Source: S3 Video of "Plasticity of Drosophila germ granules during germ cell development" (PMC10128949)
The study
The authors examine germ granules, which are membraneless assemblies of RNA and protein, in the pole cells (germ cell progenitors) of Drosophila embryos. They follow the granules' form, composition and function as the embryo develops.

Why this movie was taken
It is a second example of an experiment in which granules within a pole cell are given different colours so that their material can be followed. The granule protein Oskar is endogenously tagged with Dendra2, which is green until converted to red (shown as magenta) by 405 nm light. A small region of the pole cell was stimulated for 1 s. Magenta marks photoconverted Osk-Dendra2 and green marks unconverted; where both overlap, the signal looks pale or white. The live embryo is at nuclear cycle 14. Single panel, showing a 1 µm deep region of the cell; one z-series every 20 s, clock in minutes:seconds, 00:00 to 04:40. No scale bar. Yellow arrows, added by the authors, point to granules of interest.

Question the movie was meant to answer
How do individual granules behave relative to one another over several minutes, and what happens to the distribution of the two colours?

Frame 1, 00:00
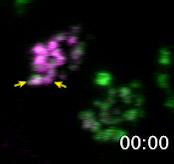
The system is the germ plasm of a pole cell, a germline progenitor at the embryo's posterior. Its germ granules are condensates without membranes, built on Oskar, which recruits Vasa and other proteins that hold maternal mRNAs such as nanos, protecting them and controlling their translation. Conversion of Dendra2 is irreversible, so each Oskar molecule now carries a record of where it was during the 1 s pulse. If all Oskar exchanges through the cytoplasm, or granules fuse and their contents blend, the two pools should even out; if granules hold their Oskar or only touch, neighbours should stay distinct. In younger embryos about 44% of granule Oskar exchanges, with a half time near 10 s, and the rest stays put (PMC6191285).

At the start, the pools are strongly segregated. Photoconverted Oskar dominates a tight group of granules, while granules at its edge carry both forms, probably because they were only partly exposed. A separate group keeps mostly unconverted Oskar but already shows a weak converted signal, proportionally several times that of granules at the margins of the view. This fits one cell in which a mobile fraction, or stray light from the pulse, has reached the second group, with neighbouring cells at the margins; without a membrane marker it is a guess. Little signal lies between granules, so most detectable Oskar is condensed. One converted assembly surrounds a dimmer core, either a hollow granule or several granules packed in a ring. At the arrows, a mixed granule abuts a more fully converted one, a contact that will test whether neighbours merge or remain separate.

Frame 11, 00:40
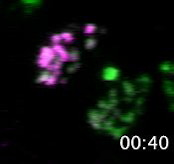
The germ granules are rearranging within their cluster while each keeps its own mix of Oskar. The whole field shifts together, probably from movement of the cell or embryo, but the converted granules also move relative to one another. At 00:20 they form a chain reaching outward, and by 00:40 one strongly converted granule lies apart from the cluster beside a mixed one, neither having taken on the other's composition. The marked pair stays in contact for 40 s with a recognisable boundary between its mixed and converted parts, so contact alone has not blended their Oskar.

The assembly with the dim core opens up as its parts shift, which favours several granules packed in a ring over one hollow granule. Two converted granules at the cluster's edge now look joined, but because they match, fusion cannot be told from overlap within the slice. The unconverted group gains no further converted Oskar over these 40 s, so the Oskar that keeps the pools apart exchanges slowly. A faster mobile fraction could already have spread before the first frame, so the movie cannot rule one out.

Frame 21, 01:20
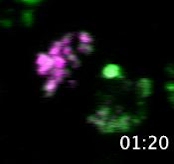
The marked granules are losing their clear boundary, the first hint that Oskar may blend between neighbours. At 01:00 a mixed granule still sits against its converted partner. By 01:20 they form one compact, paler body, with a mixed rim and a faint tail on one side, though its composition still grades from more mixed at the tail to more converted toward the cluster. This could be fusion with slow internal mixing, or one granule turning in front of the other within the 1 µm slice; a lasting uniform composition would favour fusion.

Other contacts remain unmixed. The outlying converted granule and its mixed neighbour draw closer to the cluster as a pair, yet one stays mainly converted and the other mixed, so mixing is not an automatic result of touching. The largest converted granules pack more tightly, but their shared label cannot reveal exchange.

The unconverted group thins on the side near the bright unconverted granule, probably because granules leave the slice, and it shows no clear gain of converted Oskar. The bright granule does change: between 01:00 and 01:20 its converted signal nearly doubles, although it stays mainly unconverted. The step coincides with a brighter granule and a changed slice, so a partly converted region may have come into view; gain of Oskar by exchange is the alternative.

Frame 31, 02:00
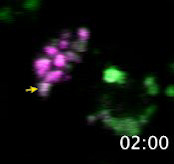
The marked pair now appears as one pale granule with a nearly even mix of both Oskar forms. The paler body and its tail were still in line at 01:40, and by 02:00 no internal boundary is resolved and the unevenness within the body is about half that of 01:00. This supports fusion followed by mixing over tens of seconds, as in a viscous condensate. However, the body is also dimmer, so part of the converted partner could have left the slice or slipped toward the elongated converted granule beside it.

Most of the cluster does not coalesce. The largest converted granules, so tightly packed at 01:20, separate into distinct bodies, so close packing was largely reversible contact or overlap. The outlying converted granule also keeps its identity beside its mixed, mostly unconverted neighbour.

The bright unconverted granule keeps the stronger converted signal it showed at 01:20, nearly twice its starting proportion, so that was not a passing flicker. Either it is taking up converted Oskar or a partly converted portion remains in the slice. Pale granules on the unconverted group's near side carry some converted Oskar, but they were already pale at 01:20, and the group's overall mix is unchanged.

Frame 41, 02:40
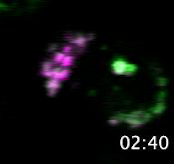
The converted granules keep regrouping without coalescing. A second converted granule appears beside the outlying one at 02:20, but by 02:40 only a dimmer, mixed body remains there, probably because granules left the slice. The large granule at the cluster's outer side also gives way to a paler mixed patch, and a ring around a dim centre reappears, again fitting several granules in contact.

The marked body persists as one mixed granule. About 40% of its signal is unconverted at both 02:20 and 02:40, against about 30% in the converted granules touching it, and it is little more uneven inside than at 02:00. It has regained brightness, so its earlier dimming was probably a focus effect. A mixture that lasts 40 s is what fusion with mixing predicts, although two granules overlapping within the slice remain possible.

The bright unconverted granule resolves into two lobes, and converted signal now fills its larger lobe rather than only a fringe; its proportion continues to creep up. The other unconverted granules trace an arc, and the bright assembly lies inside the dark space this arc borders, with small dim granules visible around it from 02:20. If the space is the nucleus, the assembly could be a nuclear germ granule, a class known in pole cells that grows by this stage (PMC6191285). Slow entry of converted Oskar could then explain its gain, but the slice is also shifting.

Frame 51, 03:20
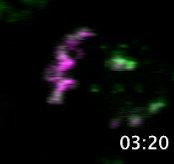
The germ granule cluster is stretching into a curved chain, while its members keep different mixes of Oskar. At 03:00 a gap opens between the two strongest converted parts and pale granules reappear at the cluster's far end; by 03:20 they line up as an arc, as if loosely held along the cell cortex or nuclear surface (a guess). At the other end a dimmer, evenly mixed tip now sits against a strongly converted neighbour, so their contact has not evened out the label. If the tip is still the marked body, it keeps its blend without merging further, which does not count against the earlier fusion; but it can no longer be followed with certainty as the slice changes.

The bright unconverted assembly dims and spreads, exposing a grey-pink patch. Both forms of Oskar dim together from 03:00 and their proportion stays the same, so this change is mainly a shift of the slice rather than sudden exchange. A granule in the unconverted arc looks similarly mixed, but the arc is also thinning, so different granules may have entered the slice. The dim granules in the supposed nuclear space are now more numerous than at 02:40. Pole cells can contain nuclear germ granules, so they do not rule out a nucleus.

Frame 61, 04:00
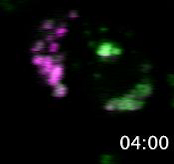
The cluster's chain of germ granules is coming apart at one end, showing that much of its continuity was contact rather than fusion. At 03:40 the chain is still connected and its other half packs into a broad converted mass. By 04:00 the loosened end has separated into small bodies, some strongly converted and others grey-pink and mixed, so these neighbours have kept different Oskar compositions. The packed half stays joined, but its shared label cannot show whether anything fused. The mixed granule at its tip remains paler than the converted granule it touches, which fits slow or little exchange across contacts.

The bright assembly recovers its strong unconverted signal, but it does not return to its starting composition: its main lobe still holds about twice the original proportion of converted Oskar. Its balance moves partway back toward the unconverted form, and since conversion is irreversible, part of the earlier swing was probably a different portion in the slice. The persistent part could be real uptake of converted Oskar. The unconverted arc likewise refills, probably as granules return to the slice, with a pinkish granule persisting at one end. The dots in the supposed nuclear space, still unconverted at 03:40, are fewer and dimmer.

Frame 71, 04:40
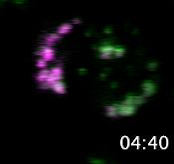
The germ granules end the movie still largely segregated by their Oskar history, even though their contacts keep changing. By 04:20 the loosened converted granules line up again in an arc, so the separation at 04:00 was a reversible rearrangement or granules changing focal plane, not lasting dispersal. The packed mass meanwhile divides into distinct bodies, showing that much of it was not fused. At 04:40 granules crowd together again at one end, where the mixed granule remains paler than its neighbours.

The bright assembly keeps its raised converted share at 04:20, and by 04:40 it dims and shows grey-pink patches along one side. The dimming, as at 03:20, points to a different part in the slice. Its proportion of converted Oskar is nevertheless well over twice that at the start, so gradual exchange is a serious possibility here. In the unconverted arc, the pinkish granule stays distinct beside its neighbours.

The two arcs now curve around a shared dark space that holds the bright assembly and several small, mainly unconverted granules, consistent with one cell and its nucleus. Overall, the granules mostly touch and regroup while retaining their Oskar, with one probable fusion, the marked pair, and a possible slow gain in the bright assembly.

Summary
Germ granules are condensates built on Oskar that hold and regulate maternal mRNAs for the germline. Because Dendra2 conversion is permanent, each granule here carries a record of its Oskar's origin. At 00:00 converted Oskar fills one tight cluster, with mixed granules at its edge, while a separate group is mainly unconverted. The granules then keep changing contacts. The marked mixed and converted neighbours lose their clear boundary by 01:20, look evenly mixed at 02:00 and stay so through 02:40, which favours fusion with mixing. The cluster stretches into a curved chain by 03:20, partly separates at 04:00 and lines up again by 04:20. The unconverted group becomes an arc by 02:40, facing the converted one across a dark space, probably the nucleus. Both groups remain mostly segregated at the end. The bright unconverted assembly is the exception: its converted share steps up at 01:20 and stays raised. Granules therefore mostly touch, regroup and separate while keeping much of their Oskar. Some apparent changes reflect granules moving through the 1 µm slice.

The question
The movie answers partly. Granules move relative to one another for minutes, packing together (01:20), separating (02:00), lining up (03:20) and regrouping (04:40). The two forms of Oskar do not even out: the converted cluster as a whole hardly changes, mixed neighbours stay paler, and most of the opposite group stays unconverted (compare 00:00 with 04:40). Contact therefore does not usually lead to rapid blending. The marked pair is the likely exception. The authors' arrows go from two granules (00:00) to one (01:00, 02:00), and the body becomes even in about a minute and keeps a blend between its parents' compositions, as fusion predicts. Overlap within the slice is not excluded, and its identity is uncertain after 03:00. Slow exchange is possible, and a fast fraction could have spread before the first frame: about 44% of granule Oskar exchanges with a half time near 10 s in younger embryos (PMC6191285). Fusion between granules of matching label would be invisible.

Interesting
1. The brightest unconverted assembly lies inside the dark space, and its converted share, relative to unconverted, rises from about 0.2 to 0.4 or more after 01:20. It could be a nuclear germ granule gaining converted Oskar that slowly enters the nucleus; nuclear granules do exchange Oskar (PMC6191285). Moderately sure that the signal rises, low confidence in the cause: the step at 01:20 coincides with a change of slice, and a similar assembly in the companion movie S2 shows no such rise. Full volumes with a nuclear marker, converting only cytoplasmic Oskar, would test it.

2. Granules form arcs around a dark space by 04:40, suggesting attachment to the nuclear envelope or confinement between nucleus and cortex. Moderately sure, since similar arcs appear in S2, but a changing focal plane could contribute. Nuclear-envelope and membrane markers, with microtubule or actin disruption, would test this.

3. Small, mainly unconverted granules dot that space from 02:20, most clearly at 03:20 and 04:40. They could be small nuclear germ granules that receive little Oskar from the converted cluster. Low to moderate confidence: they may lie above or below the nucleus, and they are too dim to measure a small gain. A nuclear marker and longer imaging after conversion would test it.

